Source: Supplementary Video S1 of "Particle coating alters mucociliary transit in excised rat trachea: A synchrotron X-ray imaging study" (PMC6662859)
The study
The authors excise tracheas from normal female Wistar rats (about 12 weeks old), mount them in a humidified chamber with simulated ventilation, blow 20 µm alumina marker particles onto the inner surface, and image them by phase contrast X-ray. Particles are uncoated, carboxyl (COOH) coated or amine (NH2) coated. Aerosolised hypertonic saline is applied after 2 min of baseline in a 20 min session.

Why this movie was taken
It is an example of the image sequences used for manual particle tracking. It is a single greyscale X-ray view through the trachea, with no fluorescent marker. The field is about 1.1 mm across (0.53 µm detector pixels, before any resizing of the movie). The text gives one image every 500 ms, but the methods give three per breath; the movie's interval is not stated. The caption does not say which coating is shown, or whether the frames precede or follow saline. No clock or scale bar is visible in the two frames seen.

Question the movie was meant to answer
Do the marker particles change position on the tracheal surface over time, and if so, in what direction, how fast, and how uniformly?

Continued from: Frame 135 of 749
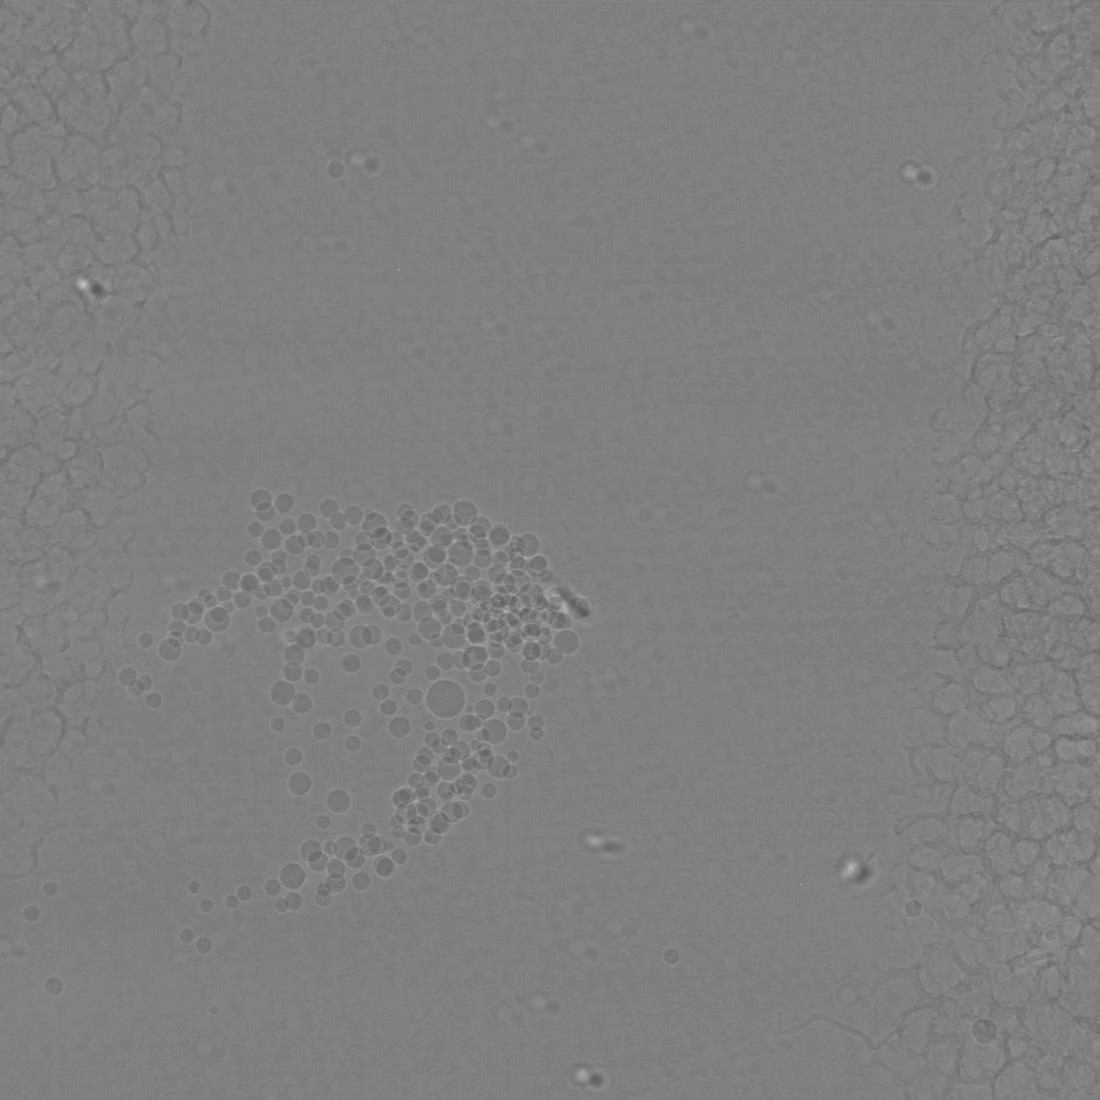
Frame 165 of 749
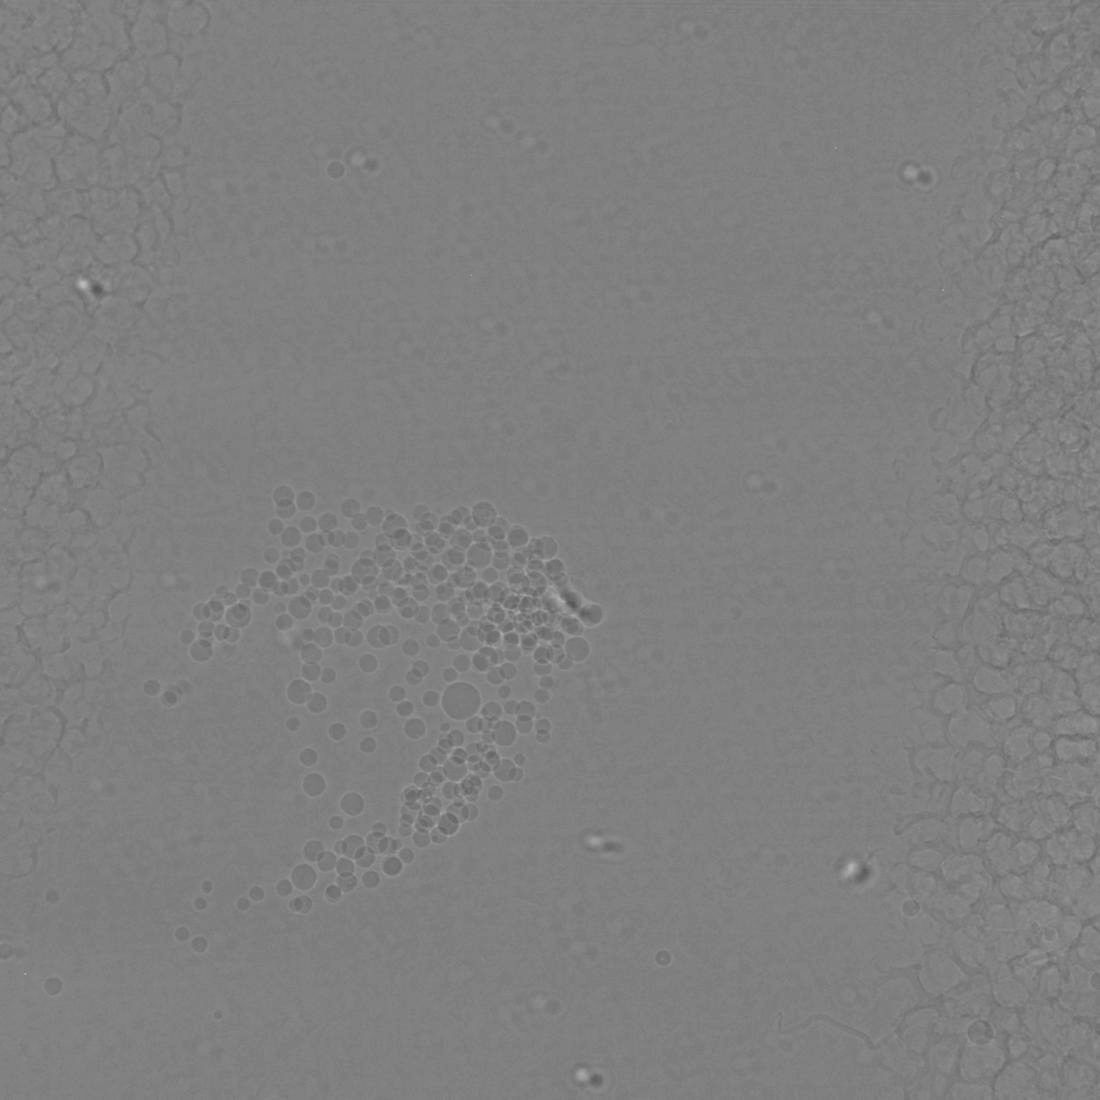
The layer carrying the raft advances in steps that follow the breathing rhythm. After the large step that ended the last breath, the largest body moved only about 5 µm in the next exposure and 10 µm in the one after, while the flanking cells swung back and out again by about 2 µm. The fall and partial recovery therefore track wall phase, so airflow or wall movement is a likelier pacemaker than particles catching and releasing at random, though either could add to the other.

The raft is still compacting. Upper rear particles and the nearer trailing arm gained about 20–30 µm, against 12–13 µm at the leading tip and opposite arm; that trailing arm kept advancing even while the middle nearly stalled.

The close pair crept back about 4–5 µm and a single particle ahead of the raft about 8 µm. Another over the near flank moved at least 20 µm backward and obliquely. The particle over the far flank has almost stopped, about 5 µm. Apart from the breathing swing both flanks' cells stayed put, so transport remains patchy with no shared direction.

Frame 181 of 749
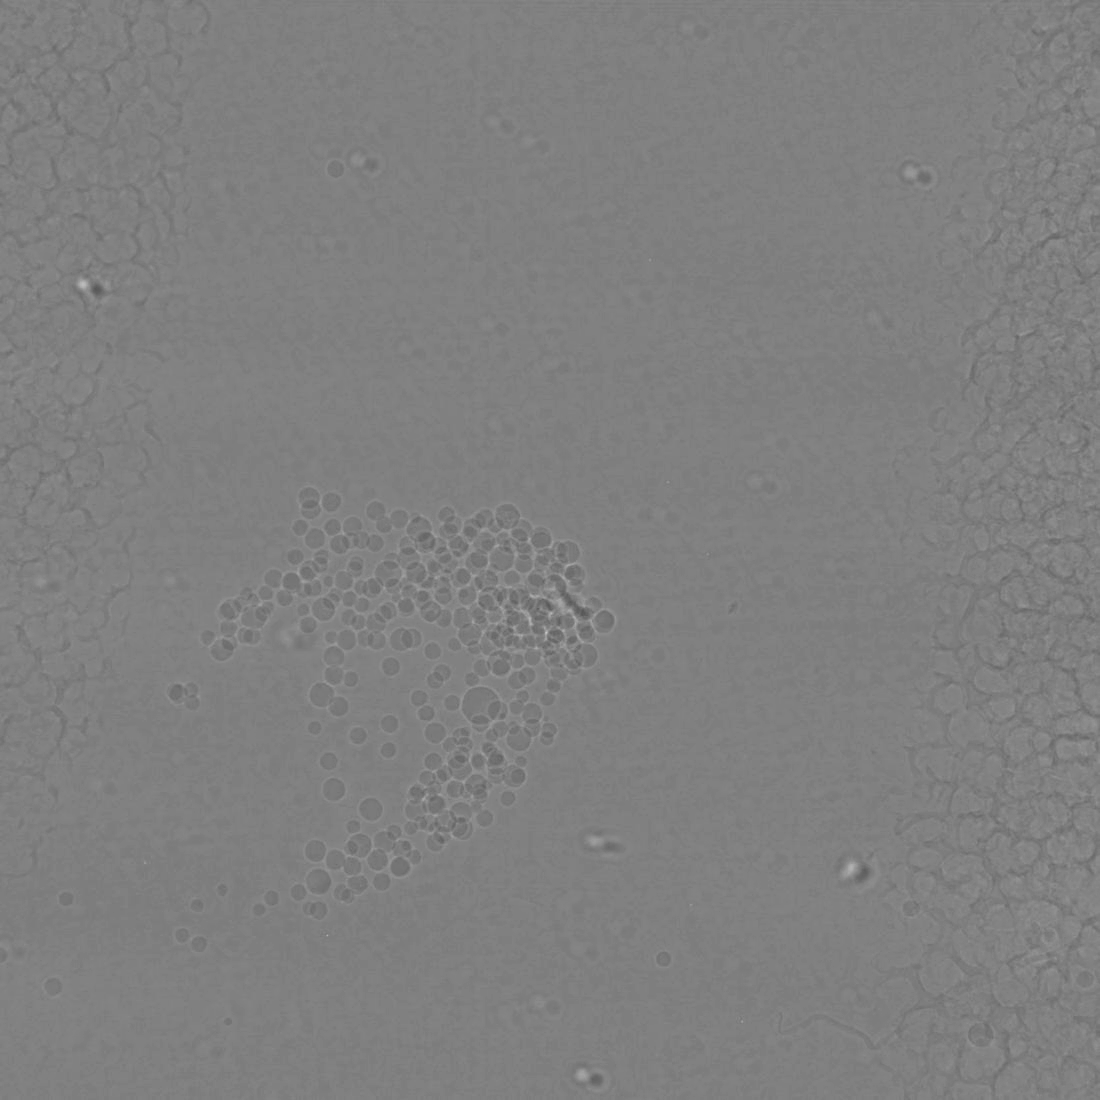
The layer carrying the raft has again taken its largest step of the breath. The largest body advanced about 20 µm in one exposure, after 5 and 10 µm in the previous two, at the same wall phase as the 34 µm step one breath earlier. The near-stall was therefore part of a breathing cycle and not the end of transport. The whole breath carried it about 35 µm, against 73 µm for the breath before, so transport is running down beneath the rhythm.

The load is being sheared from within. Particles along the upper side gained about 20–25 µm and the leading tip 11–15 µm, but the lower trailing arm gained only about 2–16 µm. Two neighbours in that arm, under 30 µm apart, moved about 16 and 2 µm. Behind them, one small particle went 15 µm forward while its neighbour slipped back about 3 µm. A uniformly sliding film would hardly separate such close neighbours; particles catching on sticky mucus or the epithelium, or riding at different depths, fits better.

The close pair has now stopped, although a single beyond it advanced about 13 µm. Other singles and both flanks' cells stayed put, so only some patches are transporting, and ciliary drive remains unproven.

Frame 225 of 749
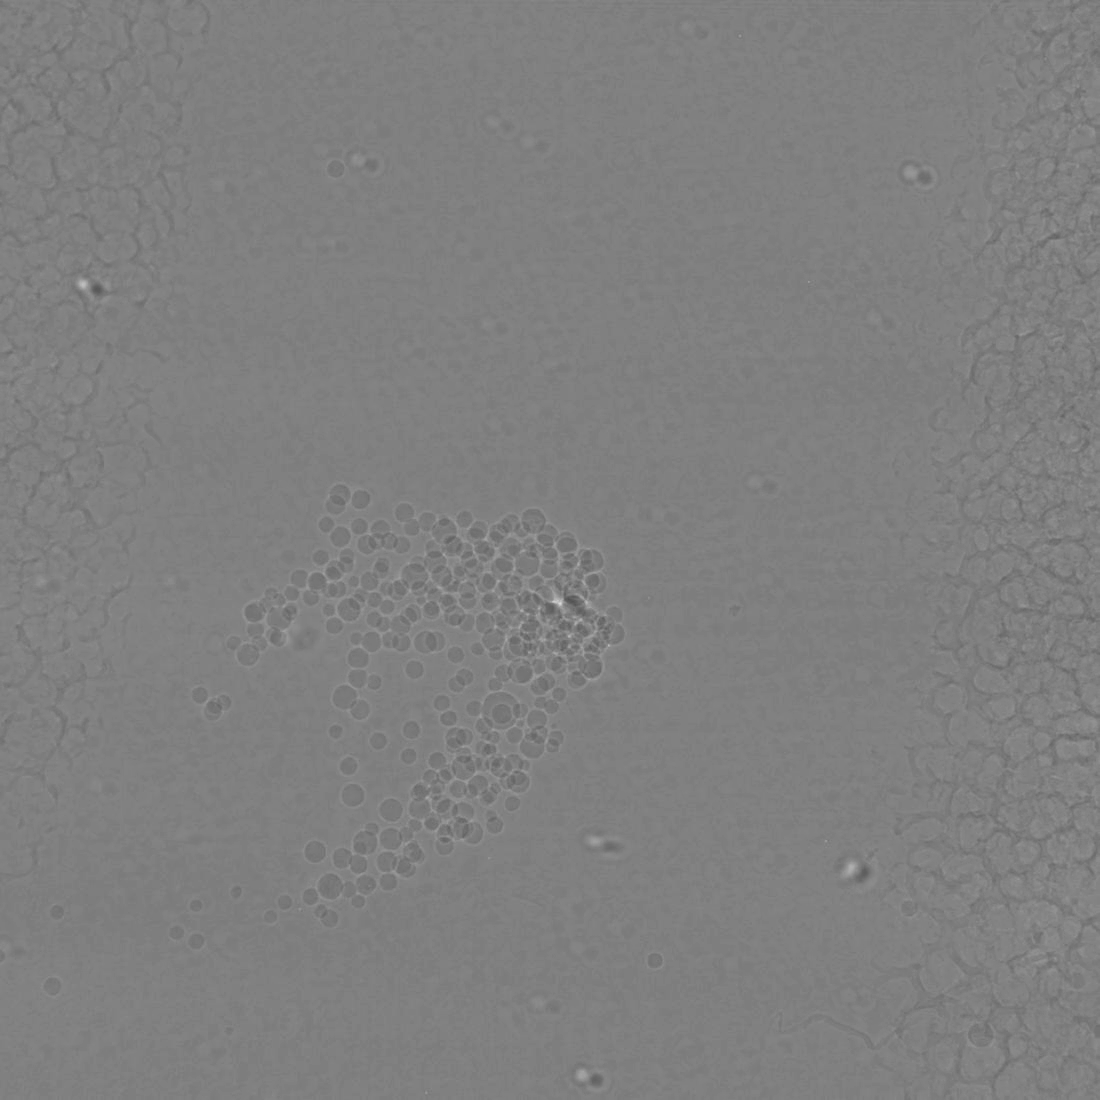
The layer carrying the raft completes another breath-paced cycle, weaker than the last. The largest body moved about 1, 6 and then 14 µm in three successive exposures, with the biggest step again where the flanking cells' shift peaks. This breath carried it about 20 µm, after roughly 73 and 35 µm in the two before. A push repeated each breath on mucus or a film that moves less each time fits this order better than random sticking and release; ciliary drive may contribute but is not needed to explain the timing.

The last step sheared the load further: over the breath one side gained about 25–30 µm and much of the slower trailing arm only 6–12 µm. One particle in that arm stayed fixed while its neighbour moved about 8 µm, pointing to local adhesion. The crowded front shifted its pattern of overlaps, probably because particles stacked at different depths slid past one another.

Outside the raft, a few small particles moved forward 12–14 µm, but the close pair slipped back 3–5 µm and a single ahead about 9 µm. The flanking cells stayed within their breathing swing, so transport remains patchy.

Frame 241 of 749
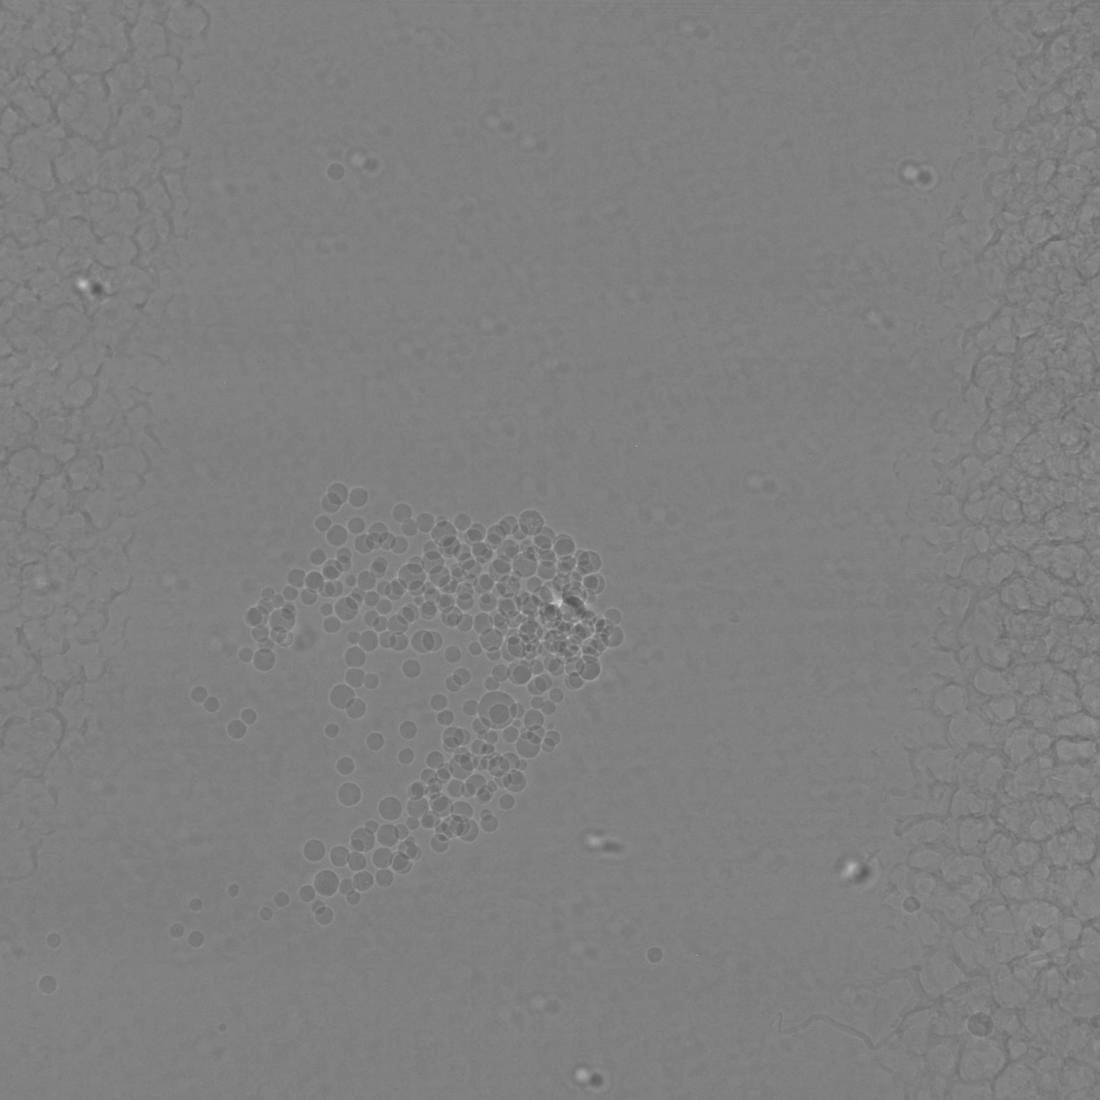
The layer carrying the raft slips slightly back at the phase of the breath that has always given it least. The largest body and most of the raft retreated about 2–4 µm, with the leading tip barely shifting, as the flanking cells swung back by about 2 µm. The matching steps in the two earlier breaths were about 5 and 1 µm forward, so a breathing-phase retreat emerging as forward drive fades fits better than recoil peculiar to this moment, though stretched mucus may supply some of the return.

Forward transport continued locally at the rear. Two particles at the raft's tail moved about 17 µm forward and obliquely. In a small group behind them, two went about 30 µm the same way while their immediate neighbours hardly moved, breaking up the group. That contrast strengthens the case for individual adhesion, or for riding at different depths. Near the near flank, one single particle probably moved almost 30 µm nearly at right angles to the raft, so local drive persists without one shared direction.

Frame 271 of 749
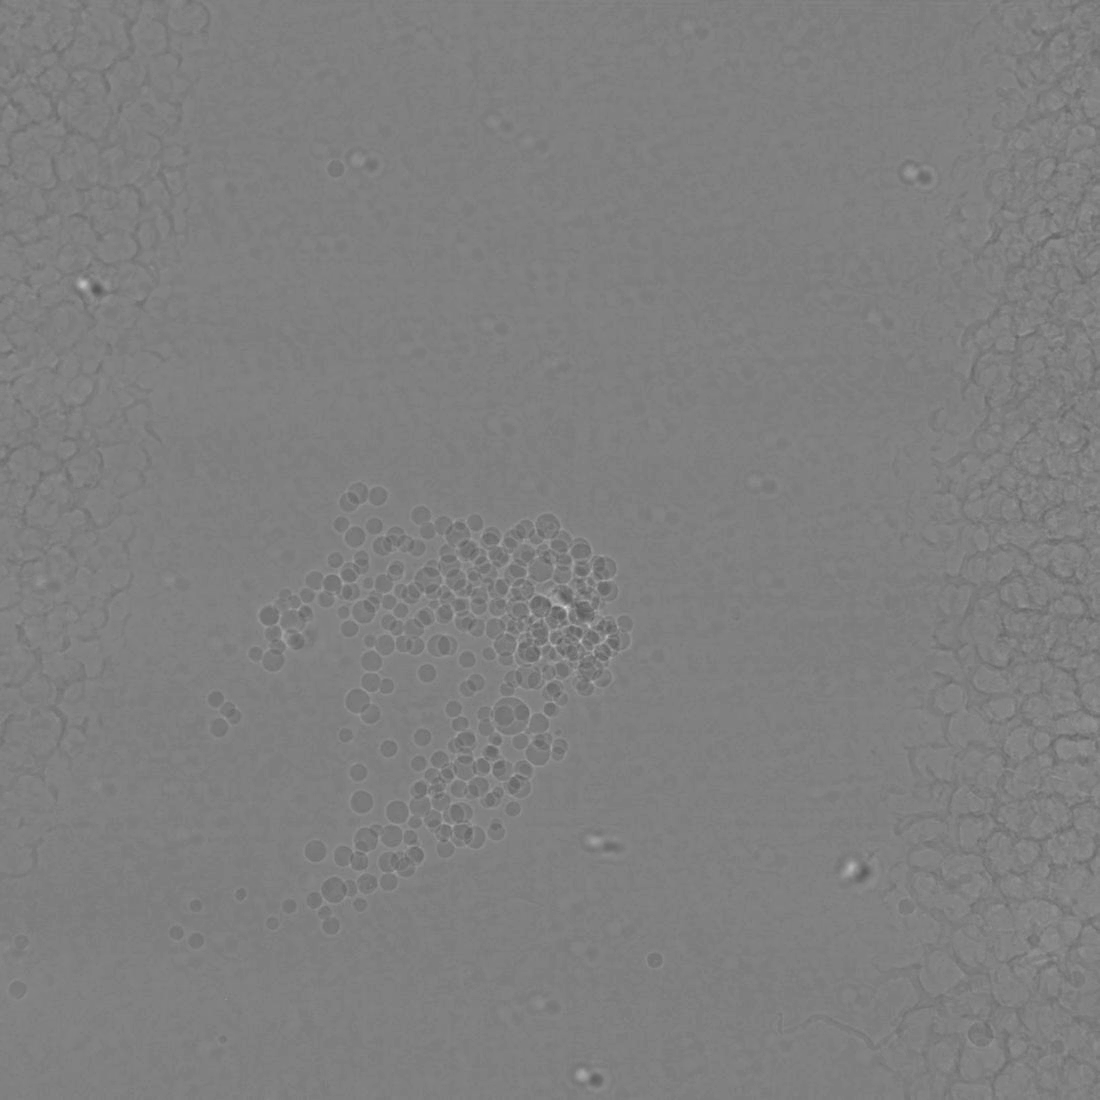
The layer carrying the raft moves forward again as the breath returns to its pushing phase. The largest body gained about 4 µm in the first exposure and 10 µm in the next, which falls where the flank cells' shift peaks. This breath carried it only about 11 µm, against 20 µm before, so the decline continues. The upper rear gained about 17–20 µm and the leading tip about 10 µm, so the load is still compacting. The lower arm drags, with one large particle at its rear fixed while neighbours moved about 3–10 µm, as local adhesion would predict.

Motion against the raft picked up at the same time. Two singles near the near flank moved about 30 µm backward, mostly in the second exposure. In the small group behind the raft, two particles went about 16 µm forward and two a similar distance back, closing up. Adhesion alone cannot reverse a particle; opposing surface currents, capillary attraction or positions on opposite walls could. The shared timing suggests the breath may push some patches forward and others back. Both flanks' cells stayed within their breathing swing, and ciliary drive remains unproven.

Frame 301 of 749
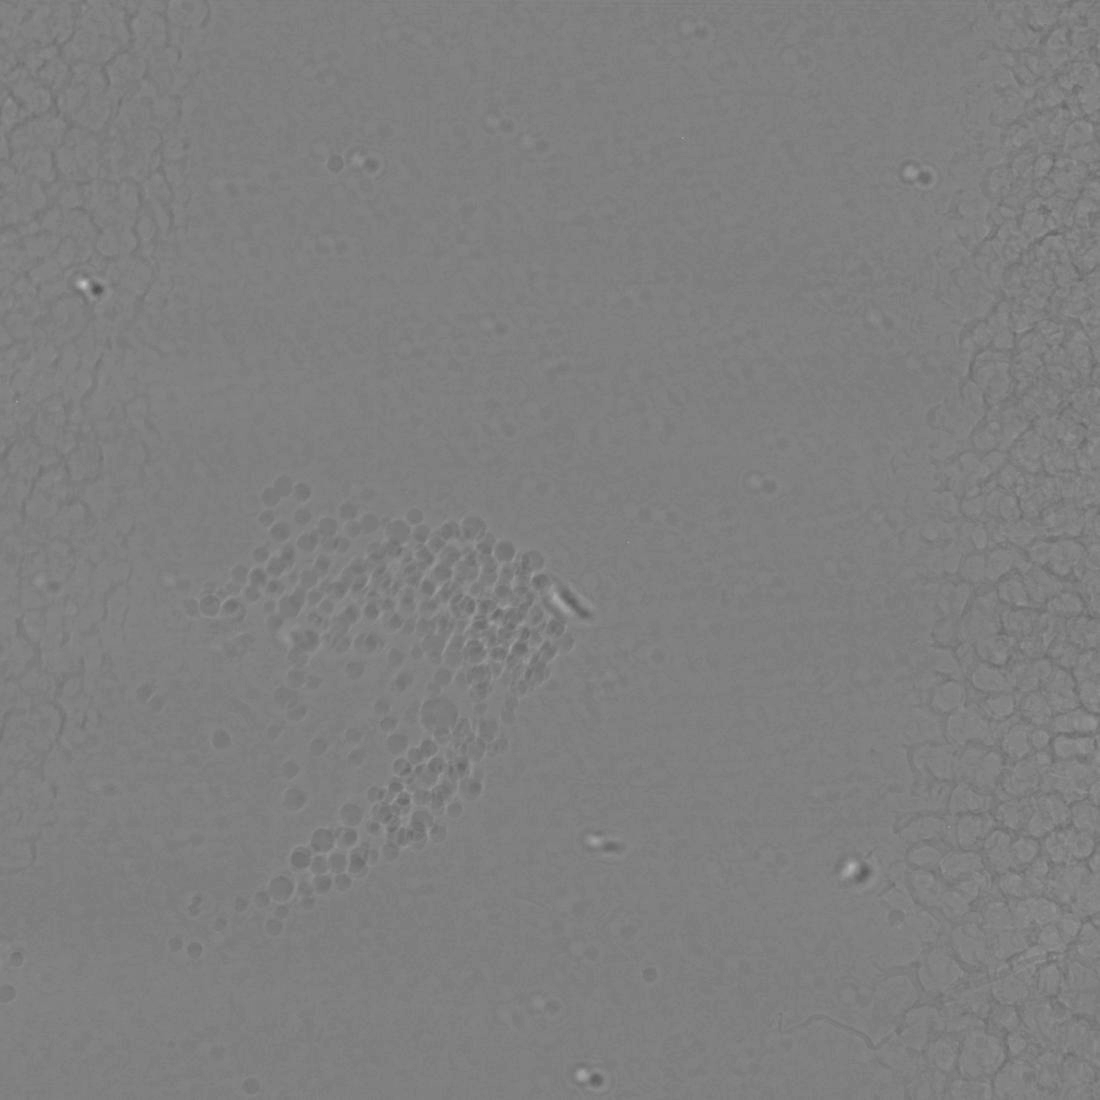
The layer carrying the raft has reversed during an oversized movement of the airway wall, undoing roughly the advance made since frame 135. The largest body slipped back about 5 µm in the first exposure, as the breath now does, then nearly 70 µm in the next. The upper rear retreated by a similar distance, the leading tip and lower arm by about 50–60 µm. In that same exposure both flanks' cells shifted about 4–8 µm crosswise, two to four times their usual swing and in its usual direction, with the near flank's outlines smeared.

An exaggerated breath, a pressure pulse or a knock therefore fits best, and it probably drove the raft back through air or liquid movement. Particle rims also became soft and streaked, which motion during the exposure explains. Arriving saline aerosol could accompany such a pulse but is not established. Elastic recoil alone seems too weak.

Away from the raft, two particles behind the lower arm moved about 10 µm crosswise and a distant single about 20 µm, opposite to the flank cells. The long backward slide was thus confined to the raft, and these particles may lie on a different wall from the flank cells.

